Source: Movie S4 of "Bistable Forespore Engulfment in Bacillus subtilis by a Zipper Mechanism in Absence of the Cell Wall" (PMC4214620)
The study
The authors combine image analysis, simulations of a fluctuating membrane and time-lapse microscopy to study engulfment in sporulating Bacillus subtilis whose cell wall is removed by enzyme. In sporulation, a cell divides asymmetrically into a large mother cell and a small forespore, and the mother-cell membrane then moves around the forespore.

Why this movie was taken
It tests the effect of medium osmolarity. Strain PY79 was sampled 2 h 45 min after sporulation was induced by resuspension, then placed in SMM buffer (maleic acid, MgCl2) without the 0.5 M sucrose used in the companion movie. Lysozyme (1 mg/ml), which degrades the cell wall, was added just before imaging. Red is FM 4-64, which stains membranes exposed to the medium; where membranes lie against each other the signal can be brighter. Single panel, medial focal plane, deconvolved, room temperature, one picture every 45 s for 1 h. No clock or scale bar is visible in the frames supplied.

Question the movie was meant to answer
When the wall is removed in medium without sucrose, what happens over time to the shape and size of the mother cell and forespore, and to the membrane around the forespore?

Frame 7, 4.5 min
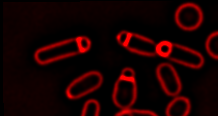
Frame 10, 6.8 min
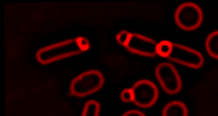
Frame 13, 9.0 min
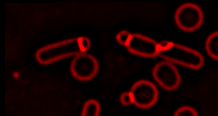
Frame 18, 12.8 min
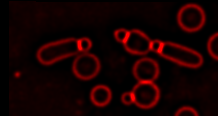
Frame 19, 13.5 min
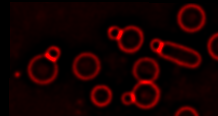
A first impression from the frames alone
An apparently complete ring is stable for minutes, then opens within about 1.5 min while its mother cell is still a rod. Frames show an intact ring through 7.5 min, a cup at 8.2 min, a crescent at 9.0-9.8 min and a band at 12.0 min; the mother cell rounds only by 15.0 min. Inference: stable, then sudden loss, fits a threshold, such as a wall rim or adhesive rim yielding under turgor, which then pushes the forespore out like a cork. Spherical mother-cell shape is therefore not needed for reversal. Established work says FM 4-64 stains sealed-in membranes poorly, so the ring was probably not closed, but rupture of a just-sealed ring remains possible.

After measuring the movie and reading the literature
Engulfed forespore ring opens before mother rounds
In buffer without sucrose, the bright membrane ring around one spore-to-be looked gap-free for 7.5 minutes and opened within about 1.5 minutes while its mother cell was still a rod; the paper already pictures this cell as fully engulfed and then retracting.

The question is whether a wrapped forespore can be unwrapped before its mother cell turns into a sphere. In this movie it can: 2 of 2 ringed forespores opened while their mothers were rods. The cause could not be tested, because there is no lysozyme-free control in this buffer, no wall label and no depth information.

The cell in the finding keeps a ring without a visible gap for frames 1-11, then is a cup at frame 12 and a crescent at frame 13. Its bright arc falls from the full circumference to 0.61 of it in one 45 s step. The mother rounds only at frame 21, 15.0 min. Drift, focus and brightness do not jump at that time. The observation is real.

The explanation offered with it is weaker. The second ringed forespore has no plateau; its bright pixels fall from 121 to 65 over frames 1-8. A sudden threshold is therefore seen in 1 of 2, and in that one the ring is clipped, and its less bright side was thinning beforehand. Both mothers widened, by about 4% and 6%, so the data rule out a need for a spherical shape but not a need for swelling.

The way the ring opens was not noted by the first reader. In this cell the gap first points 52-60 degrees off the cell axis and later lines up with it. Part of the sudden step may be a cup turning its mouth into the focal plane. Cup rotation is known in cephalexin-treated cells (PMC5158138; PMC6684271). But the forespore touches a neighbour, whose signal contaminates the angles, and the left cell shows no lasting sideways gap. That is one cell, and suggestive only.

The bright dye label from the first frame suggests a cup not yet sealed by fission, by the dye logic in PMC8274934. Rupture of a sealed ring is not excluded.

With sucrose, one cup in S1 flattened on a rod (108 to 37 bright pixels over 22 frames) and another loosened from 83 to 60 and closed again to 96. Neither began as a full ring, so full reversal was seen in 0 of 2 other movies opened, but cup movement on rods is not special to this buffer.

The source paper shows this very cell as cell 3 in Fig. 7A and calls it fully engulfed, then retracting; Fig. 1A also shows retraction on a rod in sucrose. The main result is thus already there. Only the timing and possible turning of one cell remain.

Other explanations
1. Turning of an open cup brings an out-of-plane gap into view. For: gap 52-60 deg off axis in 1 of 2 cells, precursor at frame 11, later swing. Against: the band ends flat and small (33-36 px, frames 18-20), so real retraction also occurred; the left cell shows no lasting sideways gap. Single plane cannot separate the two. About 15% as the main cause of the sudden step.
2. Rupture of a just-sealed ring. For: authors call the cells fully engulfed. Against: bright from frame 1. About 10%.
3. The neighbour's pole deflects the forespore. For: contact in the one sideways case. Against as cause of opening: the left ring opens in frames 5-8 with no such contact. Could be the reason for the direction; untested.
4. Drift, focus, bleaching or repeated frames: measured and rejected, <3%. Clipping does weaken the plateau.

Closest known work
Nearest: PMC4214620 (source; passages, Figs 1 and 7 opened). Same cell, same reversal, rod state visible; differs only in that the timing and turning are not described.
PMC5158138 (passages opened): cup rotation relative to the side wall in cephalexin-treated sporangia; there the cup rotates with the wall present, here it opens during wall removal.
PMC6684271 (passages opened): says the same and warns that rotation does not show extent of engulfment.
PMC8274934 (passages opened): dye logic for fission only.
PMC12720343, PMC9600426: seen only as search results. Broder and Pogliano 2006 was not found in the searches and not read.
Left as new: timing and turning in 1 cell.

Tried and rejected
Left-cell width axes in checks and control-rod axes in a check were misplaced; not used. Filled-area measures leaked; not used. Automatic hole tracking in S1 lost the forespores. The S1 box counts of a check included touching neighbours (the bottom-left count rose from 85 to 107 at frame 7); replaced by following the single cup in a check, which falls without that rise. Claim of a general threshold: dropped (1 of 2). Claim that sideways opening is general: dropped (1 of 2). S3 is a simulation and was not opened.

